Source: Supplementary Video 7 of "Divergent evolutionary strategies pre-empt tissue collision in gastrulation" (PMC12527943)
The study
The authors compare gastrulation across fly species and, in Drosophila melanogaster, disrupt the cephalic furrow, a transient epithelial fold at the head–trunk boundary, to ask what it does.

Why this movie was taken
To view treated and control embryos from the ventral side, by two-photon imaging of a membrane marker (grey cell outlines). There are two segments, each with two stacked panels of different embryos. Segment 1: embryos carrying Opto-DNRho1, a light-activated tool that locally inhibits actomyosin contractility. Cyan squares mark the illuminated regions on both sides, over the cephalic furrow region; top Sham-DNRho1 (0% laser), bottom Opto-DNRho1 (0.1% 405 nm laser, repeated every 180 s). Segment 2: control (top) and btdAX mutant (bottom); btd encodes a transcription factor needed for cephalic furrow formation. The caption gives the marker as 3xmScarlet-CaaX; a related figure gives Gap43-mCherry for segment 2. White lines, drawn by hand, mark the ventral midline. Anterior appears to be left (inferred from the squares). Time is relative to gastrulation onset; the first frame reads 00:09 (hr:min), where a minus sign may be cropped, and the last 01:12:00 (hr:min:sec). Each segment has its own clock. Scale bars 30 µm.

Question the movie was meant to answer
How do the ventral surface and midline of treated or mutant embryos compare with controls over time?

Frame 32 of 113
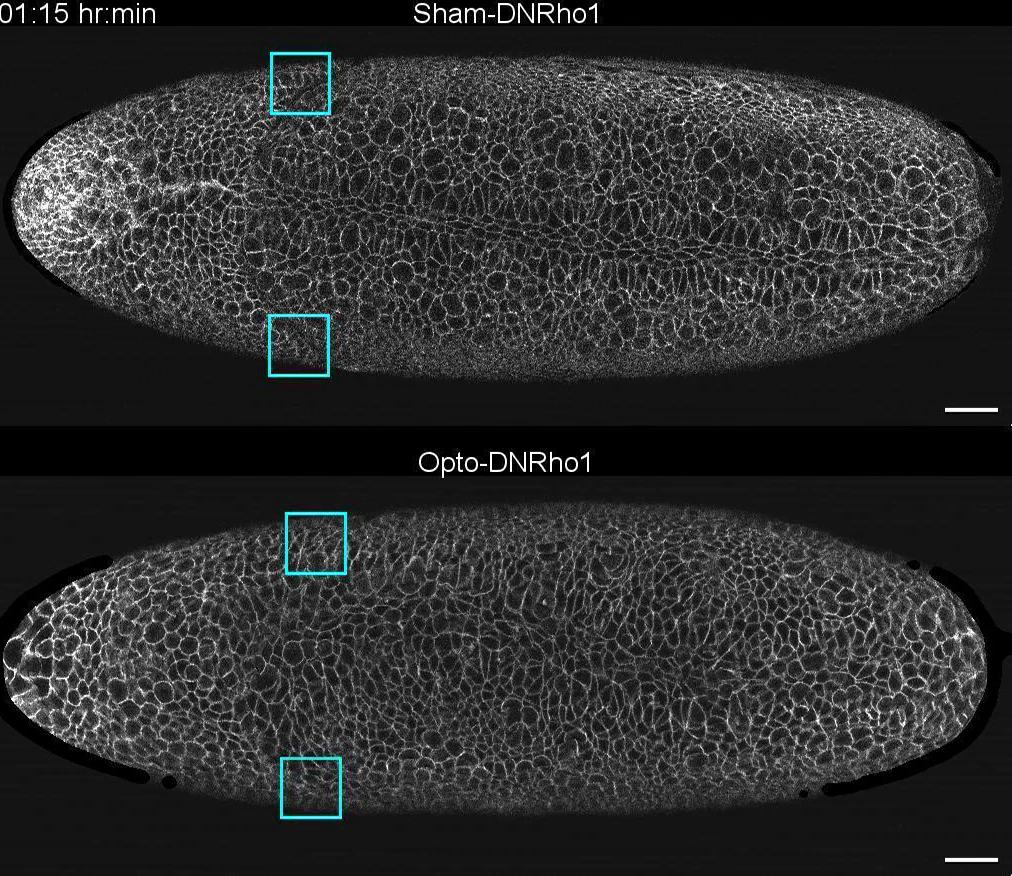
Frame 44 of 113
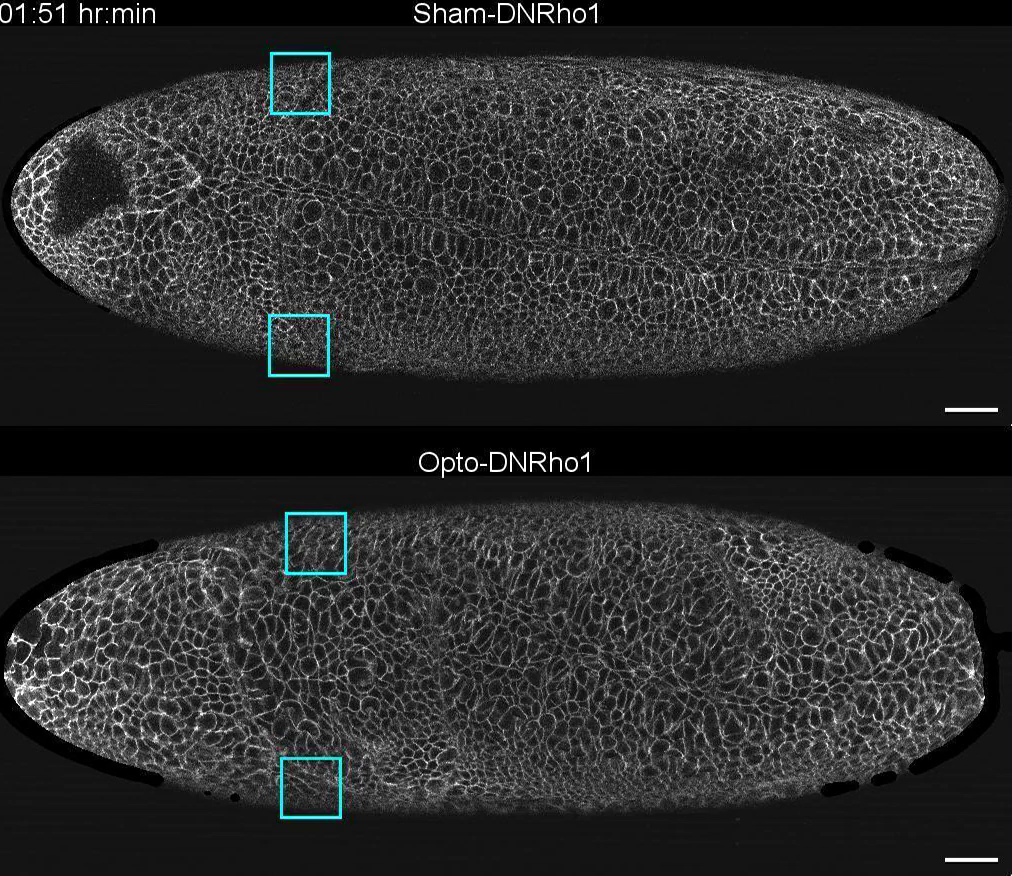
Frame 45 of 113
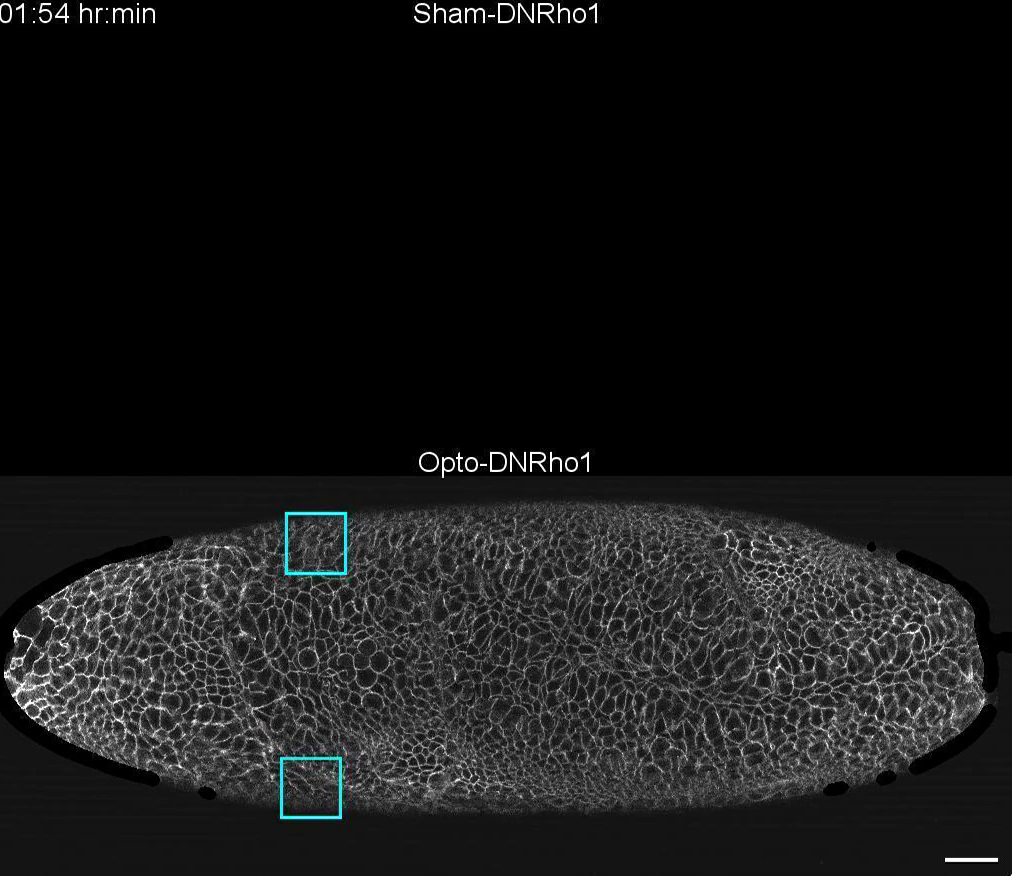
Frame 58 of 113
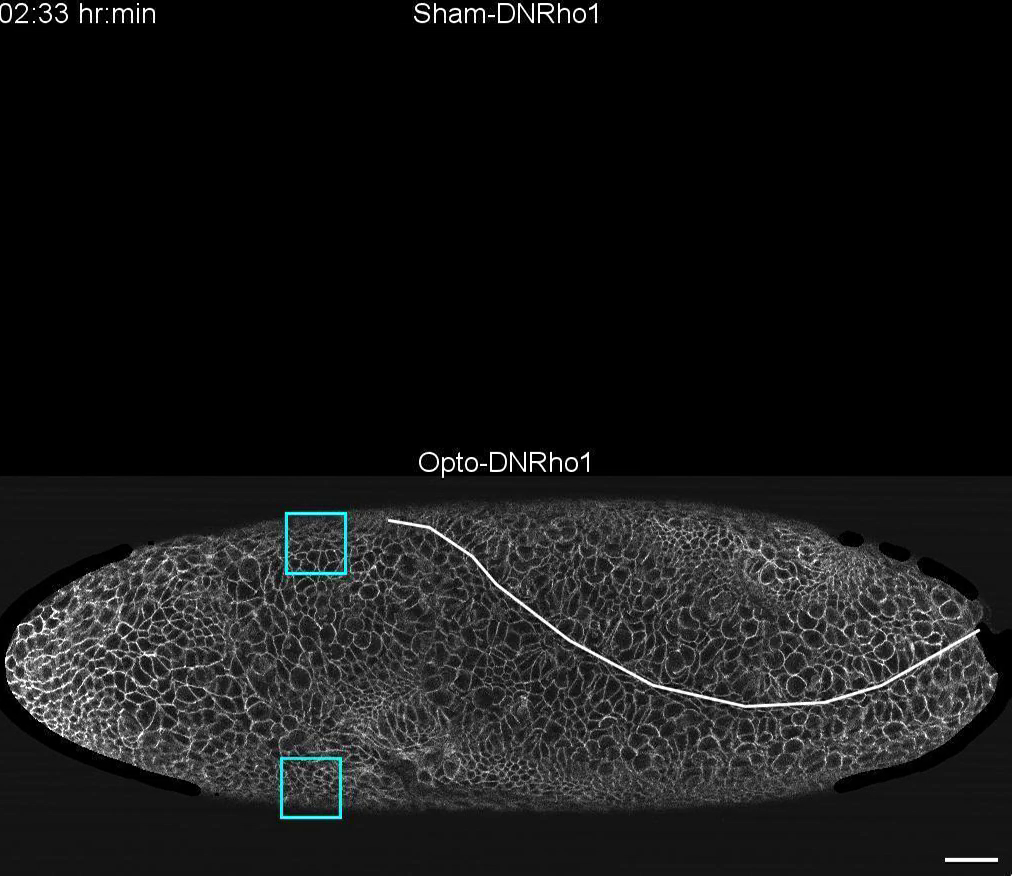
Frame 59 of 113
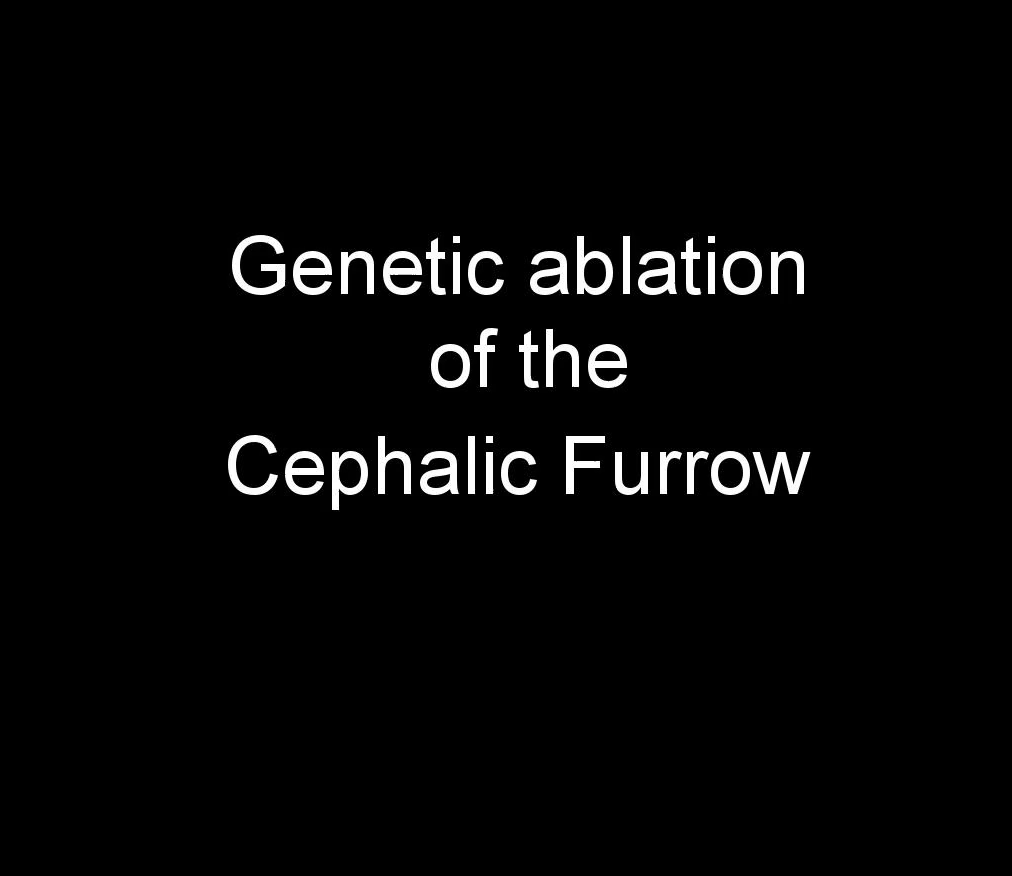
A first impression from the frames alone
Both furrow-disrupted embryos twist with the same handedness, and both controls slant weakly the same way. Seen: in the Opto and btd embryos the front of the midline lies toward the same displayed flank and the rear trunk swings toward the other, giving bends of the same sense. The sham and control lines also slant slightly this way. The notes treat each bend as a one-off sideways slip. Inference: if direction were random, two matching bends would be an even chance, so this is weak evidence. It still raises the possibility that losing the furrow exposes a small chiral bias in germ-band extension that the furrow normally masks. Competing explanations are mounting habit, image flipping, or a slight starting slant: the early lines already tilt this way, most clearly in the sham and least in the mutant.

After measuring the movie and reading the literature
Matching embryo twists do not show handedness
Two fly embryos lacking a head fold bend the same way in this movie, but the paper's own figure shows a third bending the opposite way, so three embryos split two to one and no built-in handedness is shown.

The cephalic furrow is a transient fold between head and trunk in the fly embryo. When it is blocked, the ventral midline bends as the trunk extends. The first reader saw that the light-treated and btd mutant embryos bend the same way, with both controls slanting weakly likewise, and asked whether a hidden left-right bias was being exposed. The decisive test, a signed count over many embryos with verified image orientation, cannot be run from what is published.

What is seen: the same relative sense occurs in four of four embryos here. The treated embryo's midline goes from nearly straight to 67 degrees toward the top flank at the front and 21 degrees toward the bottom in the trunk; the mutant's trunk goes from about 17 degrees top to over 40 degrees bottom. Tracking tissue without the drawn lines gives front up, rear down in all four. There are qualifications. The treated embryo's rear moves no farther than the controls' rear, so its bend is mainly the front moving, and the drawn fronts of the mutant and control lines move down overall, so some common roll is mixed in.

The handedness reading is not supported. Extended Data Fig. 7e shows another furrow-less embryo, by btd RNAi, with the mirror-image bend. Two of three one way and one the other is what chance gives. The Opto embryo in Supplementary Video 8 shows no clear bend. Display orientation is undocumented and two microscope geometries were used, so a flip cannot be excluded in either direction.

Two ordinary correlates were examined. The authors' mark for a one-sided buckle lies on the flank toward which the trunk midline bulges in three of three embryos; this would survive an image flip. But three of three is not significant, the treated embryo buckles on both sides at 30 minutes, and the mutant's surface view also shows a wide gap on the other flank. The midline's starting slant matches the final slant in five of six embryos; the water-injected control fails, and slant size does not predict bend size. Which of these, if any, is causal is untested.

The source paper already reports the distortion as variable, often associated with asymmetric buckling, and interprets it as stochastic stress release, plotting deviation without sign. The companion paper describes variable, asymmetric folds. Known fixed-handed fly body twisting involves ectopic class I myosins in larvae. What is left as new is only a prompt to score the authors' ten quantified furrow-less embryos (5 Opto, 5 btdAX) for bend sign, buckle side and starting slant.

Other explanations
(1) Intrinsic chirality unmasked by furrow loss, about 7%. For: 2 of 3 bent embryos agree, and 2 of 2 controls in this movie. Against: btd RNAi is opposite; the paper calls distortion variable and stochastic.
(2) Starting slant or mounting roll sets the sign, about 30%. For: onset slant has the final sense in 4 of 4 movie embryos and in btd RNAi (about -2 deg by eye). Against: in the H2O control the onset slant is rear-up but the final line ends rear-down and only bulges up weakly, so the net-slant rule holds in 5 of 6 (p=0.22 two-sided, post hoc). Slant size does not predict bend size (sham largest slant, little bend). Opto starts with almost no roll at its front; btdAX starts rolled to the top (-16 to -23 deg).
(3) Figure or microscope flipping makes btd RNAi look reversed, about 10%. Upright and inverted microscopes were both used; cannot be excluded. It would equally remove confidence in the two agreeing embryos.
(4) Rigid roll or drift alone: rejected for the twist, though a common roll component is present in btd and control lines.
(5) Hand-drawn line artefact: rejected for the relative sense.
(6) Unequal light dose: cannot explain btd.

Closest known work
Nearest: PMC12527943 (the source, passages and figures opened): same embryos, same distortion, variability, association with asymmetric buckling. Left as new: only the signed reading (2 of 3 one way; bulge on the buckle side in 3 of 3), too few to claim.
PMC12527948 (companion, passages opened): btd and eve ectopic folds are asymmetric, variable and mechanical; cites the distorted midlines; the passages read do not score direction.
PMC7200016 (passages opened): ectopic Myo1D or Myo1C twists larvae in fixed, opposite directions; different tissue, stage and cause.
PMC5997448 (search abstract only, not opened): chiral cell sliding twists the embryonic hindgut.
From memory, not found in checks: corkscrew germ bands in Torso-pathway mutants; germ-band twisting after integrin loss. Leads only.

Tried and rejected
Dense optical flow gave no output; replaced by block tracking. Automatic line extraction caught label text or edge in two rows of; those points were dropped. An earlier draft counted onset slant as matching in 6 of 6; rechecking the H2O control, whose final line ends rear-down, reduced this to 5 of 6. Supplementary Video 8: ventral view starts near 1 h and the Opto midline is nearly straight; its coronal section shows buckles on both sides without a clear persistent side. ED Figs 5 and 6 are lateral and uninformative. Literature searches found no report of a handed germ-band twist after furrow loss.

